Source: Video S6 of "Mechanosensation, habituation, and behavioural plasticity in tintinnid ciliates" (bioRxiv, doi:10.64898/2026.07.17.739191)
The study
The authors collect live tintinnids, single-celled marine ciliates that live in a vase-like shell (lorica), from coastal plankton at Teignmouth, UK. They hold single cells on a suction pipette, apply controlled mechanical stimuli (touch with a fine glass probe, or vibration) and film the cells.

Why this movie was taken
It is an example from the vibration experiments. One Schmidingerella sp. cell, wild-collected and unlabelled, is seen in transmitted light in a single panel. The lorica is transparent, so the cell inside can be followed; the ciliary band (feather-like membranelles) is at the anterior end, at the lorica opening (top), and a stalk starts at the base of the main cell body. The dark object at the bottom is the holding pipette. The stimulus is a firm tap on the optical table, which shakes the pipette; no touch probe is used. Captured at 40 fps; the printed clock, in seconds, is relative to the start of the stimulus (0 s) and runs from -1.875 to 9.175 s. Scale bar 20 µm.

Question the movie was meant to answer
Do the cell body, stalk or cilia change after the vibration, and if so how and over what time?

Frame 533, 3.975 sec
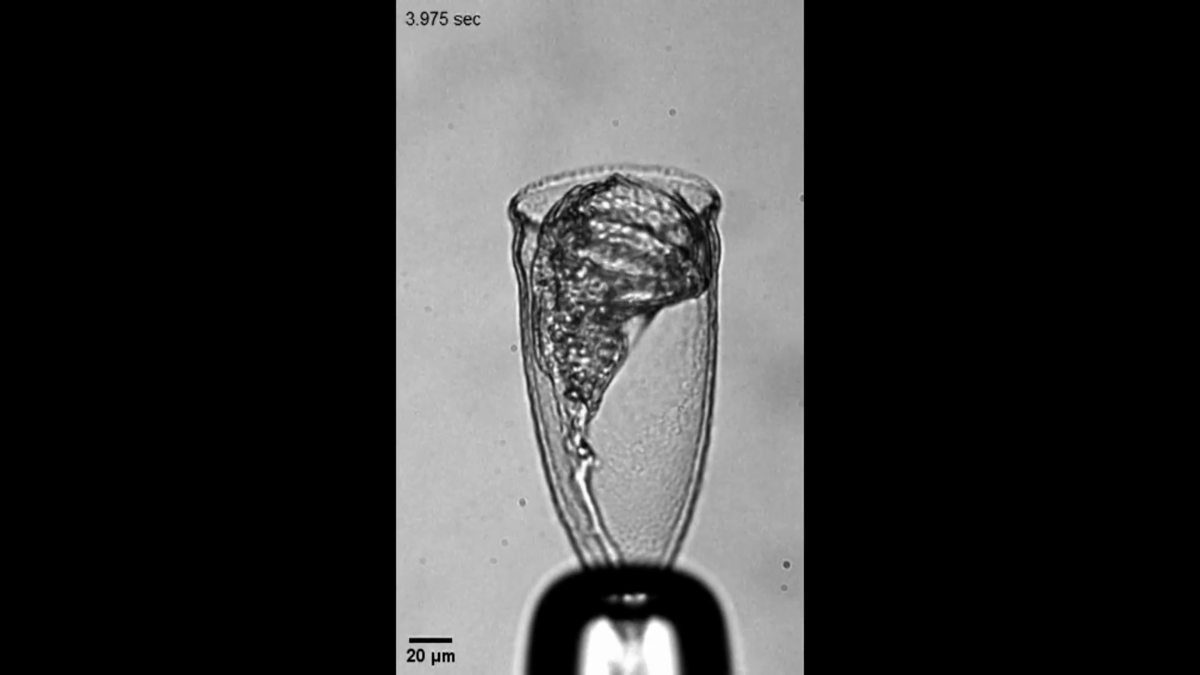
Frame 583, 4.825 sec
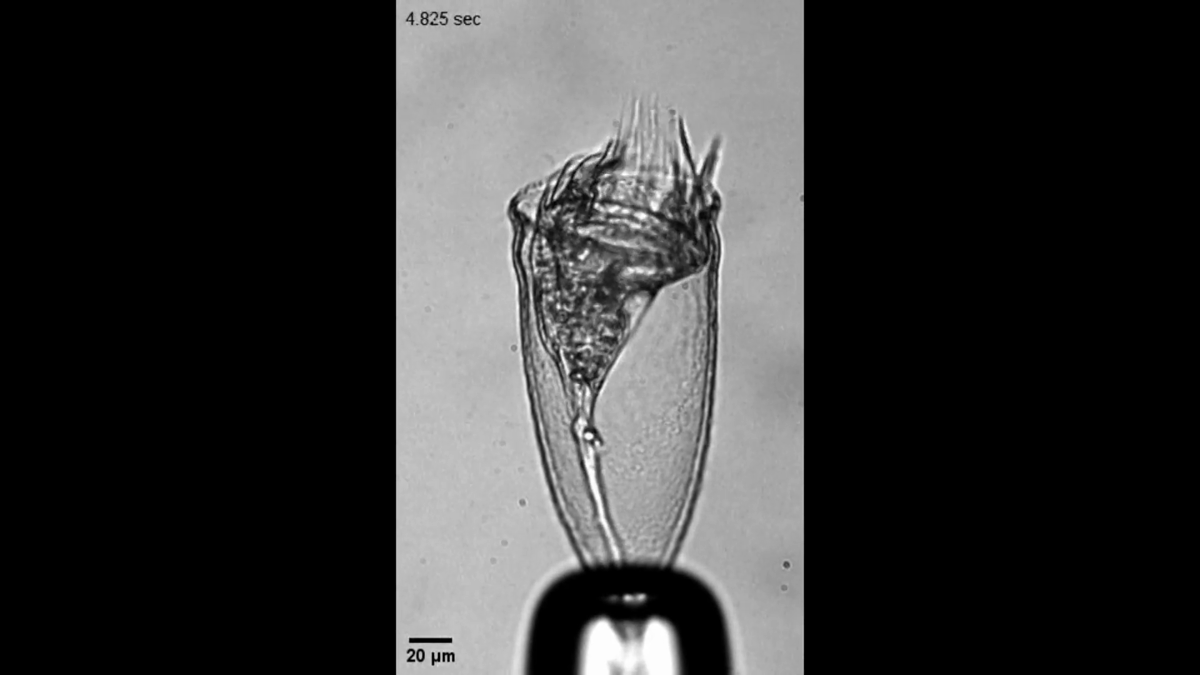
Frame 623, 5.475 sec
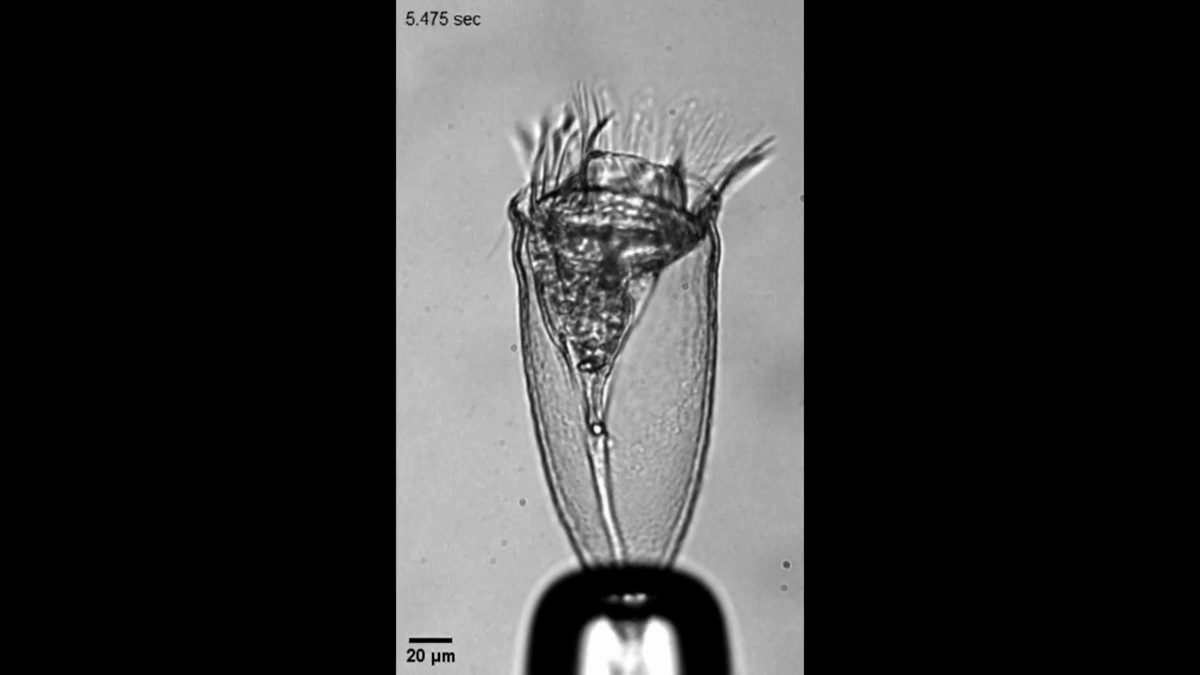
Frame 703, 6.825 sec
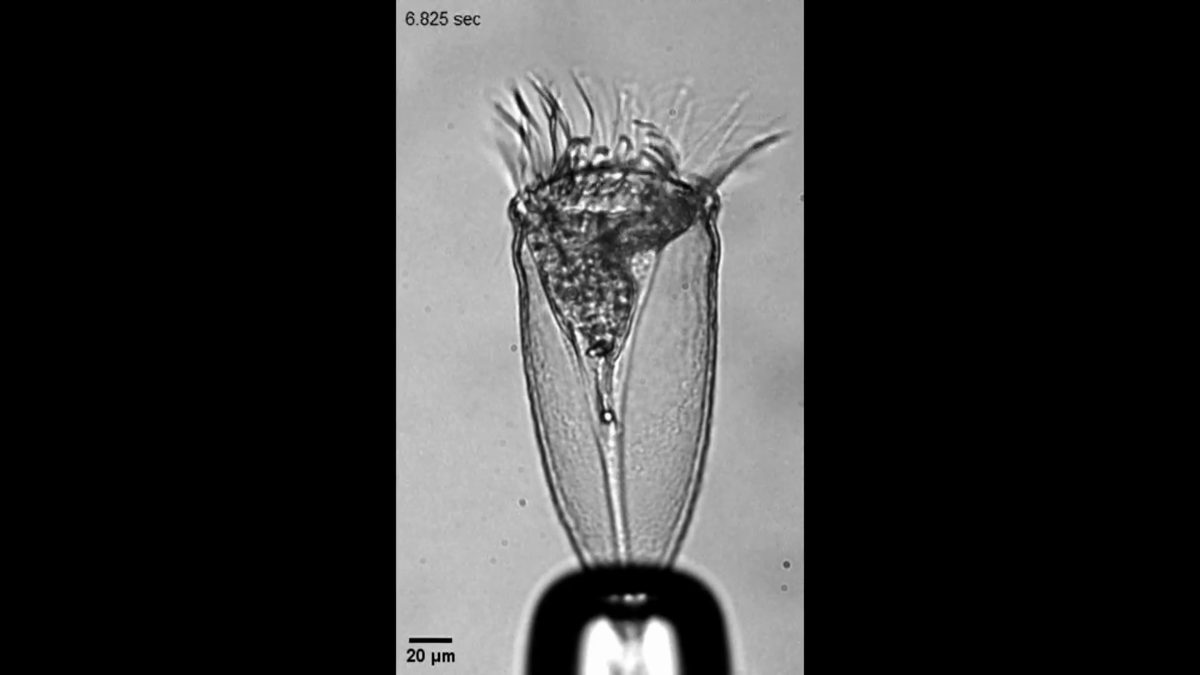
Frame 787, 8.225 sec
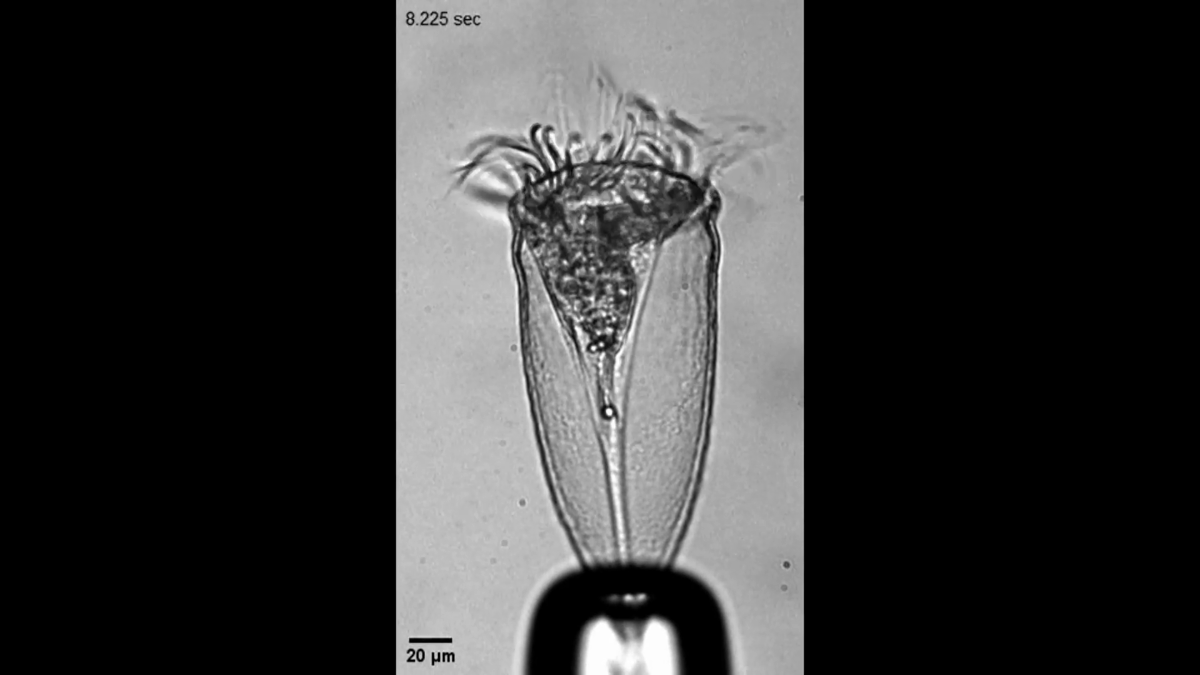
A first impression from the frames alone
Inner membranelles stay joined in a dome and come apart abruptly just as beating returns. Seen: the outer plates open while a sharp-edged, ribbed dome remains over the oral surface from about 5.05 s. Its upper edge breaks into short dark segments from about 5.7 s, then resolves into separate curled plates between about 6.65 and 6.825 s. The first frame-to-frame shape changes appear in this same region. Inference: the tips may be held together (interlocked, adhering or still actively flexed) until active bending pulls them apart, or their release may let beating start. A membrane or mucus film over the oral end would be another explanation.

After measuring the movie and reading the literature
Inner cilia seem to move before outer ones
In one shelled single-celled swimmer recovering from one shock (1 of 1 usable events), a closed dome of short inner cilia over the mouth was already moving before it came apart, and before at least part of the long outer crown started to beat.

This rests on one recovery in one cell. The order of restart could not be repeated, and a test that removes smooth unfolding gave a mixed answer; both limit what follows.

When a tintinnid is shaken it stops its cilia, folds its crown inwards and drops into its shell. The first reader saw a dome left over the mouth as the outer plates opened, and thought that it came apart just as beating returned. The dome is real. From about 5.05 s it stands 12-16 µm above the collar line. Its edge is smooth until about 5.6 s, splits into dashes at 5.625-5.675 s, shows changing gaps from 5.925 s and becomes separate curled hooks at 6.725-6.825 s. The hooks match those beating before the tap and after recovery, so the dome is most likely the short inner tier of the folded membranelles. In Tintinnopsis everta the cilia shorten inwards and the membranelles of disturbed cells lie motionless over the oral field.

The timing needs correcting. The dome moves before it opens: its rim shifts 1.1-1.9 px between frames at 5.6-6.4 s, against 0.4-0.7 px for the collar, then 3-6 px. Release of stuck tips therefore cannot be what starts the movement, although contact may limit it.

Whether inner cilia restart before outer ones is less firm. The dome passes half of its full motion at 5.525 s, the back cilia at 6.45 s and the left tuft at 6.825 s. The centre-left and right zones show no such lead, because they were still unfolding and unfolding passes the filter. At 80% of full motion the dome leads all four zones, by 0.1-0.4 s; an earlier half-rise measure gives 0.05-0.375 s. So the lead is clear for two of four outer zones, and its length is uncertain.

The cause is untested. The oral field under the dome moves in step with it, so hidden cilia there could be shaking the dome. At 40 fps beats near 36 Hz are aliased. The other contraction movie has an opaque shell and shows no inner-first order.

The paper reports arrest, folding and recovery over several seconds and prints the dome unlabelled at 5.1 s. Its Fig. 6 plots and Supplementary Fig. S7 follow body position only. Seven searches found no report of this order. Timing rim and outer tufts separately in the authors' 33 contractions, with high-speed filming, would settle it.

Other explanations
1. Hidden buccal or endoral cilia under the dome shake it: the oral field moves in step with the dome, at 58% of plateau or less early on and passing 50% at 5.45 s against 5.525. Not excluded, 0.3.
2. Leftover unfolding and lifting read as beating: likely for part of the signal before 5.6 s, since unfolding outer tufts pass the same filter. It does not explain flickering gaps at 5.9-6.4 s with a steady collar. 0.15 as the whole account.
3. Stuck tips whose release starts the beating: as trigger, contradicted by movement before opening; loose contact that limits the stroke is untested. 0.1.
4. Mucus or membrane film: no remnant leaves and the rim becomes hooks. 0.03.
5. Peristomial surface or focus: the rim moves relative to the collar line, but rear cilia are blurred, which lowers their signal. 0.05.
6. Aliasing hides outer beating: would need every quiet tuft locked to the sampling. 0.05.

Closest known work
Nearest: PMC6055699 (opened by keyword; Tintinnopsis everta). Same: disturbed cells retract with motionless membranelles bent to the centre of the peristomial field, and membranelles are triangular with cilia shortening inwards. Left as new: how the closed crown reopens, i.e. movement in the closed inner tier before it opens, in 1 event.
PMC6736674 (opened by keyword; Antetintinnidium): motionless membranelles form a cone in contracted cells; no reopening.
PMC7384128 (opened by keyword; Schmidingerella meunieri): ultrastructure of the oral apparatus; no dynamics.
PMC6189993 and PMC7017328 (Vorticella, Stentor): search hits only, not opened. Seven searches of open papers found no inner-before-outer restart; older, closed literature was not searchable here.

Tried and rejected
My earlier claim of an outer delay of about a second is withdrawn: the lead depends on threshold and zone. Alias-frequency spectra: broad 3-5 Hz peaks even in drifting tufts, no frequency claimed. Column-wise rim tracking jumped between plates and was replaced by a whole-rim path. The path-based gap fraction did not show the gaps of 5.9-6.6 s seen by eye (0.06-0.12, against 0.04-0.10 before), so those rest on images. Fixed-ROI differences mix in unfolding. Video S7 motion maps gave no inner-first order; long cilia at upper left moved at least as much as inner ones at frames 1680-1760.

